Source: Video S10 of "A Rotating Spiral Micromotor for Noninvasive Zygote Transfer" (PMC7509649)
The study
The authors 3D-print metal-coated (tantalum/iron) spiral and helical micromotors, drive them with an external rotating magnetic field (up to 20 mT), and test them as carriers for single bovine or mouse oocytes and zygotes, with embryo transfer to the fallopian tube in mind.

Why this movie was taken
It follows mouse zygotes during and after handling by a spiral. Two examples, each with a different zygote and its own spiral, are shown one after the other in microfluidic channels (PDMS) with culture medium. Example 1 starts on day 1 with an undivided zygote; example 2 starts on day 2 with an embryo already at the two-cell stage and is assessed on day 3. Each was incubated for about 24 h before live/dead staining: fluorescein diacetate (green, live) and propidium iodide (red, dead). Transmitted light, inverted microscope, 10x, recorded at 10 frames per second; printed labels give example, day, step and playback ("real time", "still frame"). The dark curved object is the spiral. Scale bar, where shown, 100 µm.

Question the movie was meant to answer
What happens to a zygote during magnetic handling by a spiral, and what is its condition after incubation?

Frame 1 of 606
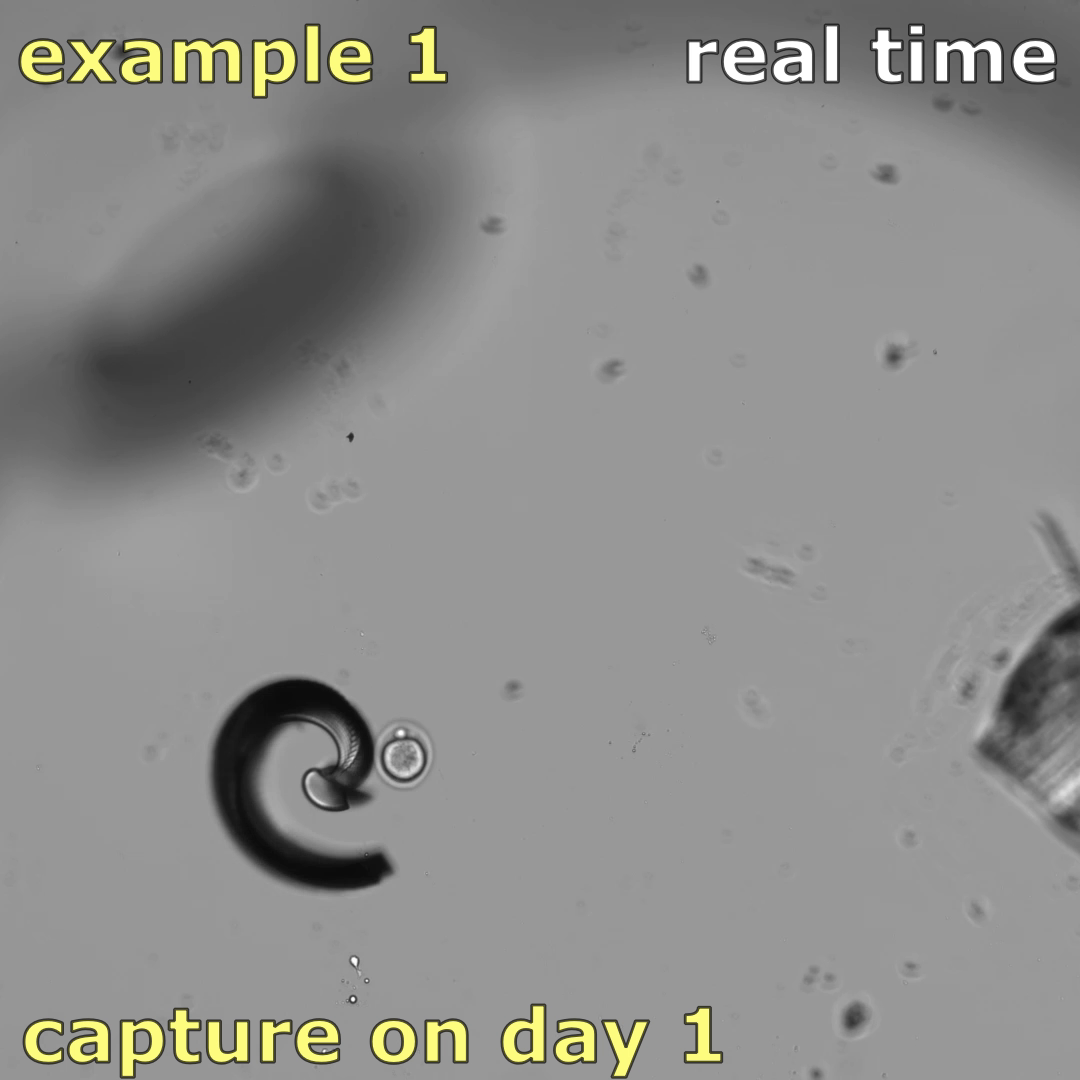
The system is a single mouse zygote, the fertilised egg before its first cleavage. Its plasma membrane encloses granular cytoplasm, and around it lies the zona pellucida, a glycoprotein shell that takes up contact forces and will hold the blastomeres together after division. Here the zygote is one round, undivided cell inside a pale, intact-looking zona, separated from it by a narrow perivitelline space. A small bright body in that space is probably a polar body, a by-product of meiosis; pronuclei cannot be made out at this magnification.

A mouse zygote has no motility of its own. In the oviduct, cilia and muscle contractions move it while it lives on its maternal stores, chiefly taking up pyruvate, and the first cleavage usually comes about a day after fertilisation. The experiment replaces that transport with a magnetically rotated spiral, and asks whether contact, shear and confinement harm the membrane or stop development.

At this point the zygote sits free in the medium, just outside the spiral's outer turn and not yet enclosed. It shows no flattening, blebbing or shrinkage, so it starts in apparently good shape. That is a judgement of form only: viability has not been tested, and the staining comes after incubation.

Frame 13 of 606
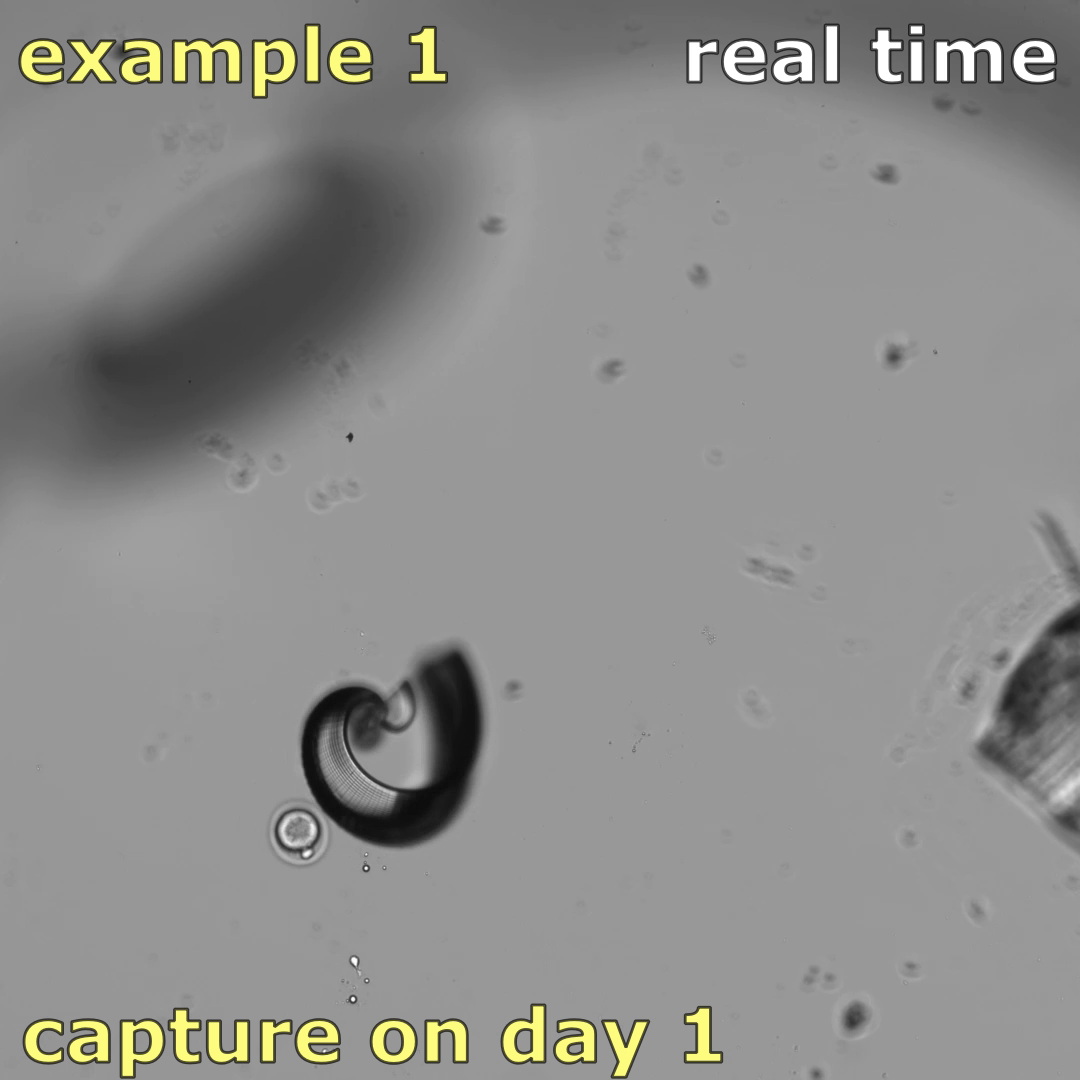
The zygote is being carried passively around the outside of the turning spiral, and over about a second it moves from one flank to the other, more than two of its own diameters away. It meets the spiral's free end, then stays against the outer turn and partly overlaps it in projection, but has not entered the coil. At this scale viscosity dominates, so contact and dragged fluid probably move it together; the movie cannot separate them.

The zygote also turns: the small body in the perivitelline space goes from one side of the cell to nearly the opposite side. It stays inside the zona throughout, which supports its being a polar body and suggests that the contents are rolling rather than being squeezed.

The zona stays round and the cytoplasm keeps its outline, with no lasting dent or leakage. The zona probably takes most of the contact load, but subtler membrane damage would not show here.

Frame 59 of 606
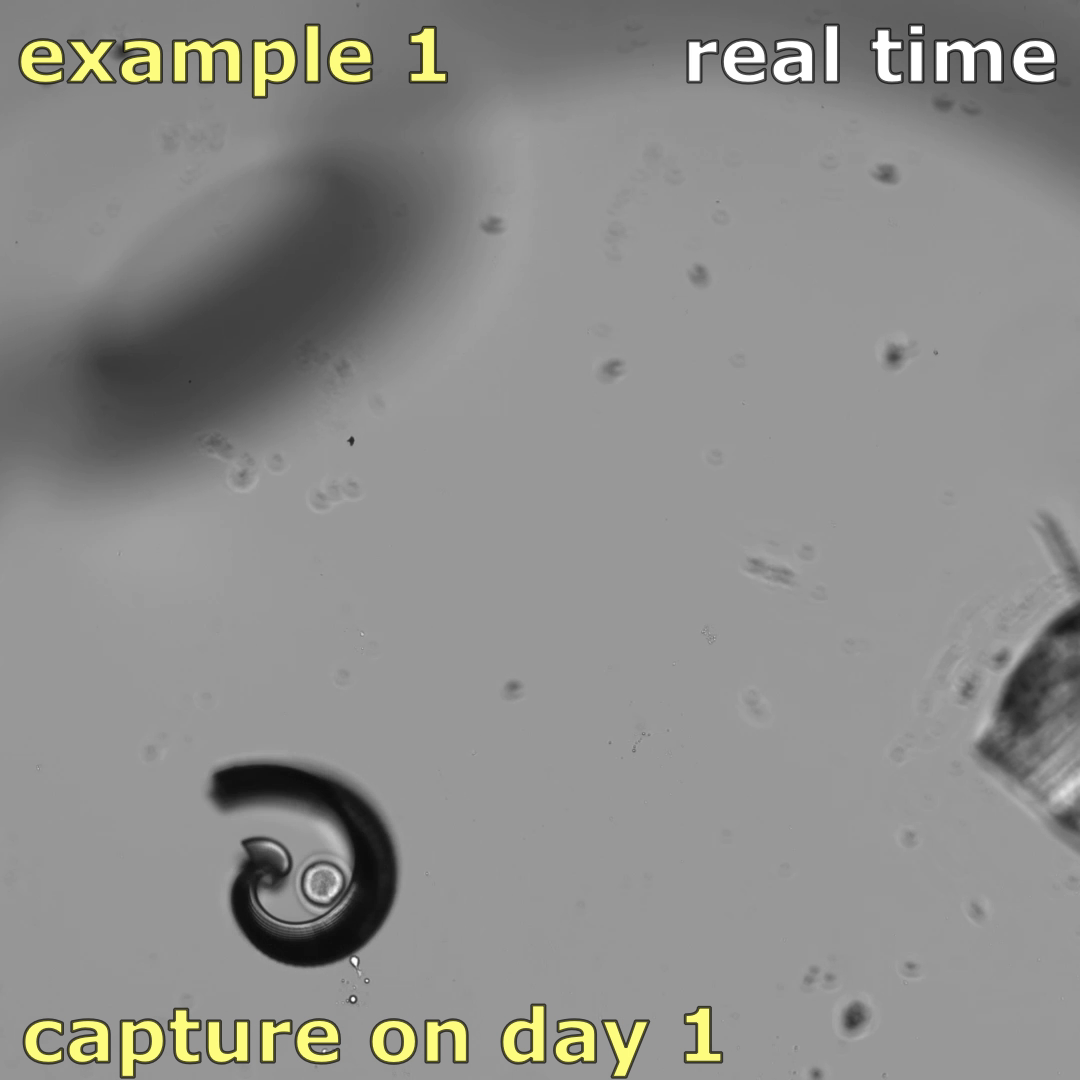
The zygote has now been captured: it passes through the spiral's open mouth, between the inner tip and the free outer end, and finishes in the lumen against the inner face of the outer turn. This takes under five seconds, and the cell contributes no movement of its own. It keeps rolling on the way in, as the presumed polar body shifts around the cell. The tilting spiral then hides the zygote, so any brief squeeze at that stage would be missed.

When it reappears, the zygote stays inside as the spiral turns and travels, so it is now cargo. The lumen is wider than the zona, so retention needs no compression, and the fluid around it probably turns partly with the coil, limiting shear. The open coil should also still let oxygen and pyruvate diffuse in.

The cell remains round and granular, with no visible shrinkage or blebbing. The polar body is no longer distinct, probably because it has rolled above or below the cell; nothing shows that it was lost.

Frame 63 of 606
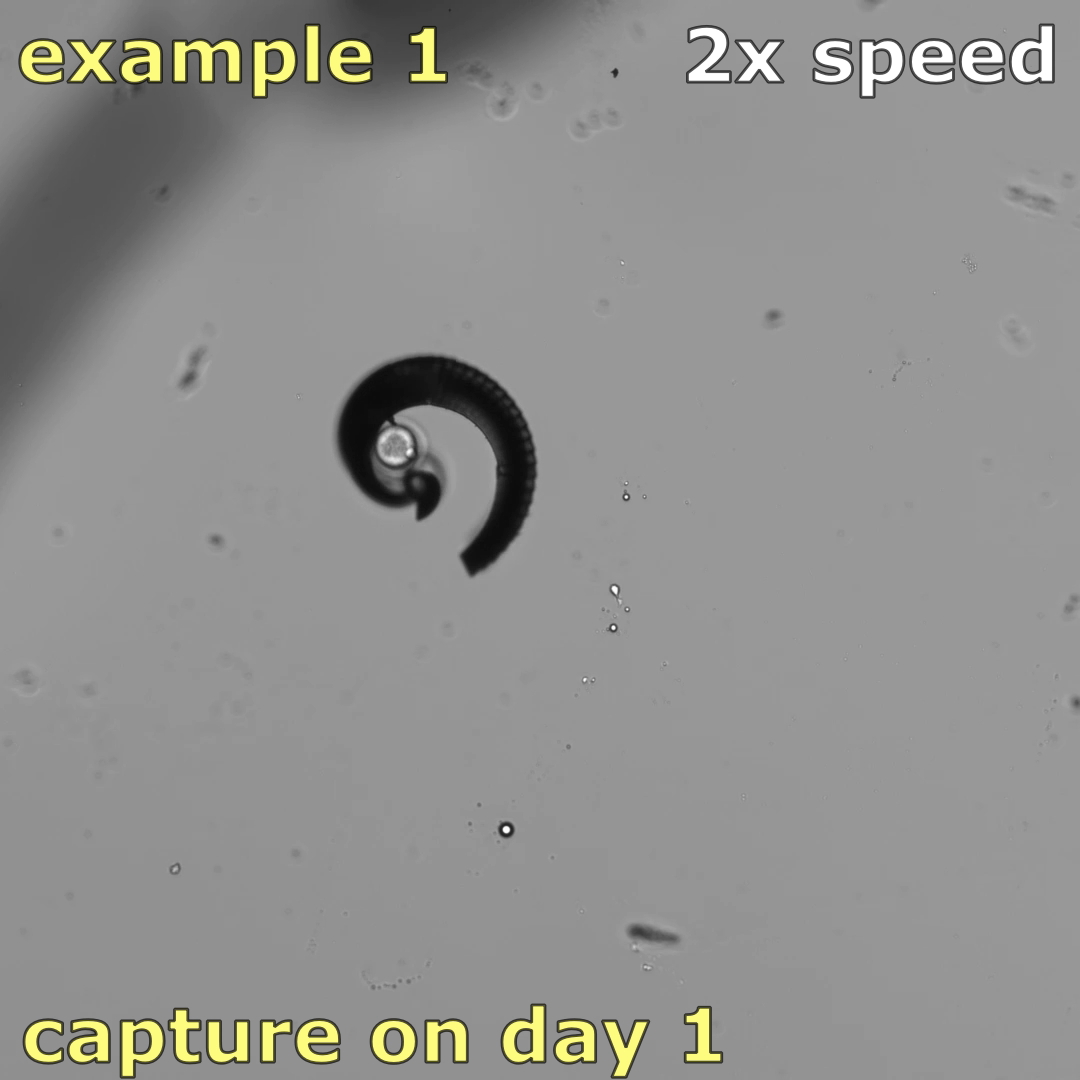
The zygote remains captive after a cut of unknown length, although the spiral has been turned over: its coil now winds the opposite way in view, so it shows its other face. The zygote now lies deeper, in the pocket between the inner tip and the inner face of the turn. Against settled debris it has shifted by about four of its own diameters, so the spiral has carried it, though playback is now 2x and the route between is not shown. The mouth is still wide open, so retention through the turnover probably depends on the coil's curvature and its sense of rotation sweeping the cell inward, rather than on gripping.

A small bright body is again visible at the cell's edge, beside the inner tip. It is probably the polar body rolled back into view, which supports the earlier reading that it was not lost.

The cell stays round, granular and undivided, with no flattening where it meets the coil. Contact forces therefore seem too small to deform it lastingly, but membrane integrity and developmental competence remain untested.

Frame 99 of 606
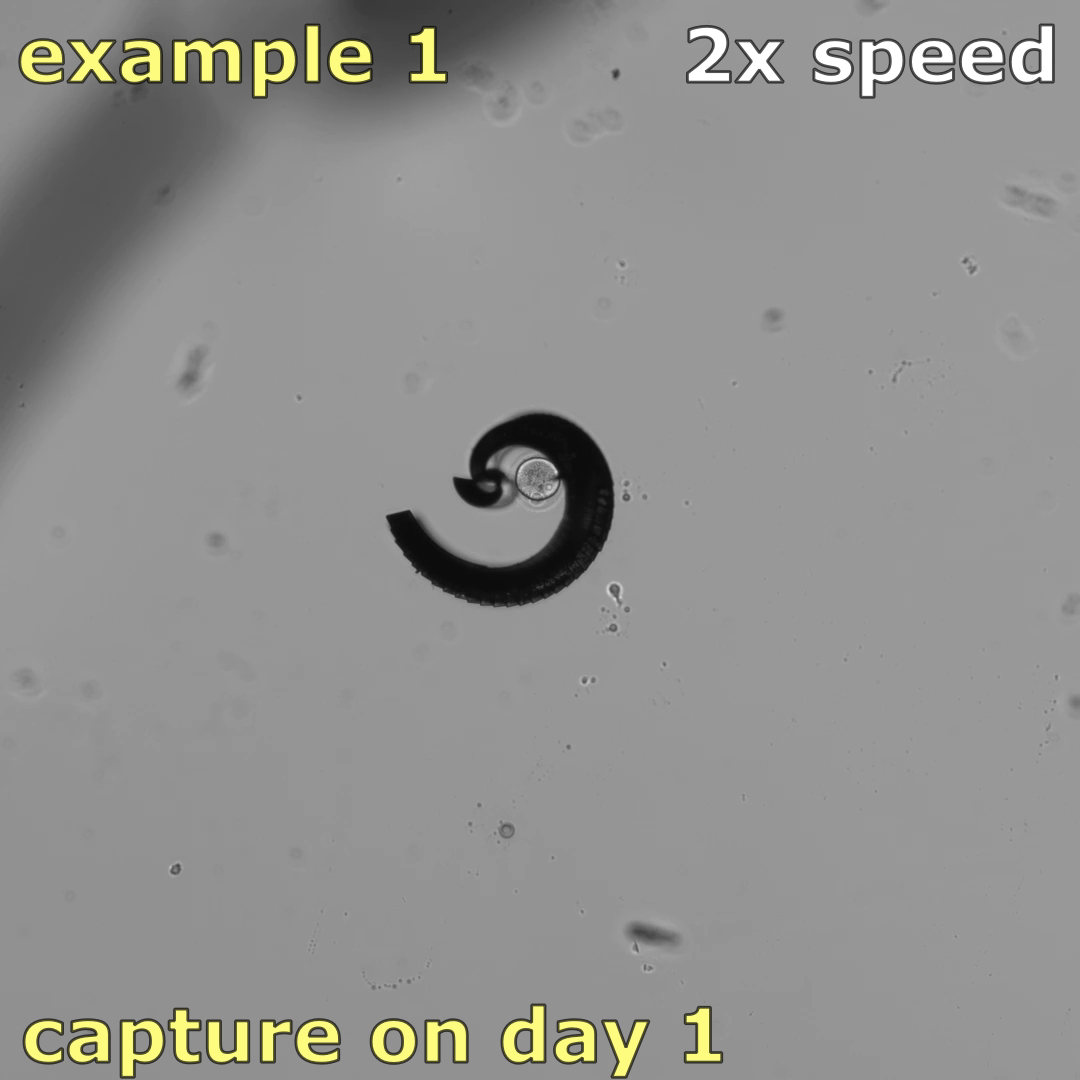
The zygote is now held securely as cargo. While the spiral turns and travels, the cell keeps its place between the inner tip and a short projection on the inner wall, so it is carried around with the coil and ends up about three cell diameters away. The spiral then halts, and the zygote stays in the same pocket. This weakens my earlier guess that retention depends on rotation sweeping the cell inward: the pocket's shape probably holds it, perhaps with light contact from the tip and projection. A cell that moves with its carrier should also meet less shear than one sliding along the wall.

After refocusing, the plasma membrane shows as a smooth, round outline around evenly granular cytoplasm, with the paler zona outside it. The change in the cell's brightness and texture is optical. The projection appears to reach the cell's edge but leaves no visible dent, although they may lie at different heights. The zygote remains undivided, as expected over seconds.

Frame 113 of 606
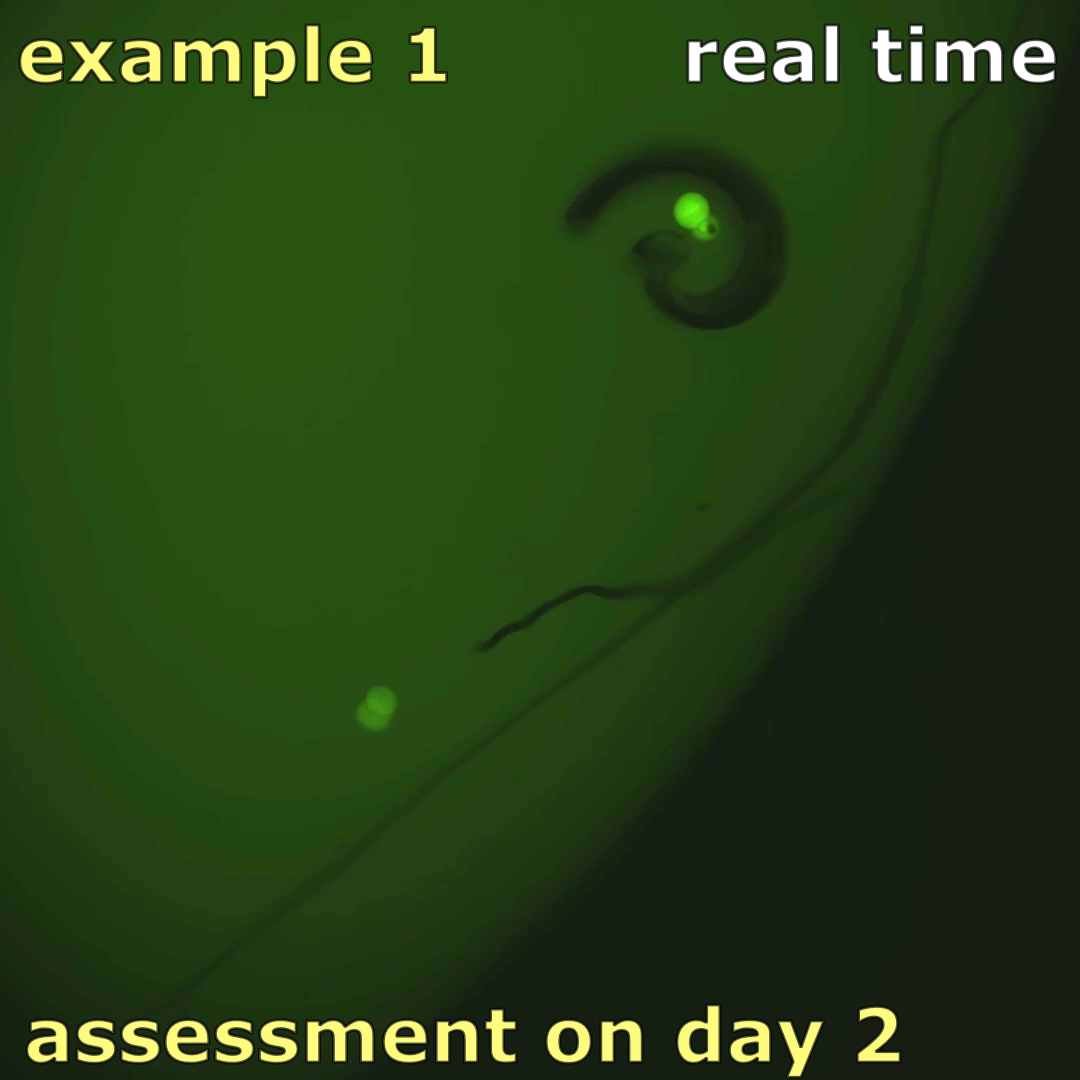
The cell in the spiral is alive by the live-stain criterion about a day after capture. Fluorescein diacetate is non-fluorescent until intracellular esterases cleave it, and the fluorescein then stays only behind an intact plasma membrane, so the strong signal reports both enzyme activity and membrane integrity. The zygote had rested unchanged in its pocket before the cut.

It is probably no longer a single cell. A bright round body, roughly the size expected of one two-cell blastomere, touches a smaller, ring-like body with a dark centre. The smaller one looks too large for a polar body, so this could be an uneven cleavage, a fragment, or a second blastomere in poor condition; these frames cannot decide.

Outside the spiral, a dimmer pair of similar-sized lobes looks like a normal two-cell embryo, origin unknown. Its lower brightness need not mean poorer health, since focus and dye loading also matter. Propidium iodide is not shown yet, so dead cells could still be missed.

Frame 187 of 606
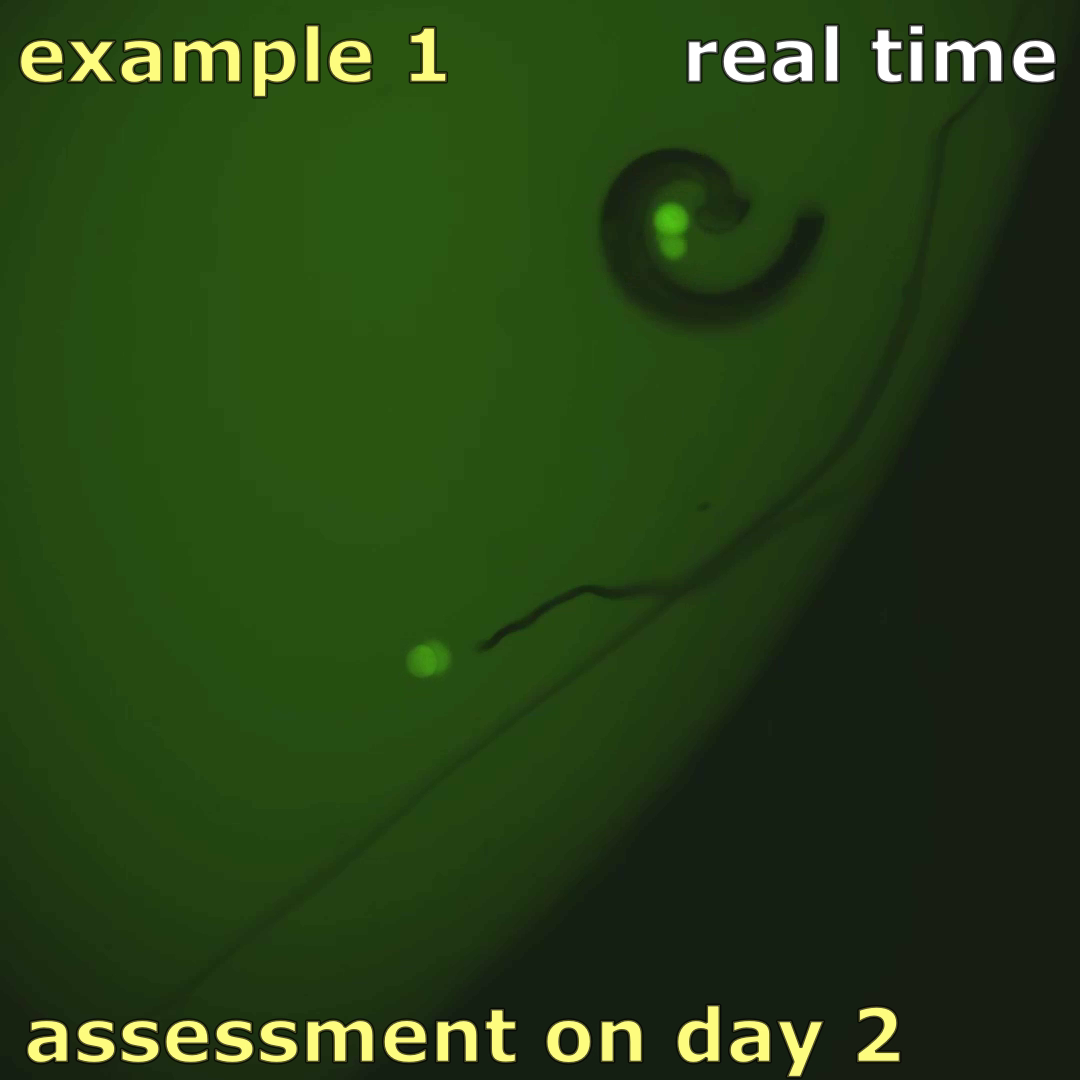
The day-2 embryo responds passively to which way its carrier turns. The spiral first rests, then makes nearly one full turn with its free end trailing, and the embryo slides outward along the wall toward the open mouth. The rotation then reverses, about two and a half seconds after it began, so that the free end leads. Over the next two seconds or so the embryo is swept back and ends deep in the coil, beside the inner tip. Rotation with the free end leading therefore seems to gather cargo, while the opposite sense moves it toward release; wall contact and dragged fluid could both do this.

Both main bodies keep their fluorescein while the embryo rolls. As it turns, the second body shows as a filled, fluorescent lobe, smaller and dimmer than the first, about 40 µm across against 51–57 µm, so I correct the ring-like impression. A small bright body, probably a fragment or polar body, sits in the cleft between them. That favours uneven cleavage. The bodies stay together, presumably within the zona, which is not visible here.

The free two-cell embryo also drifts and rolls, its lobes briefly overlapping. Its drift begins while the spiral is still, so a background current probably contributes. No propidium iodide result is shown yet.

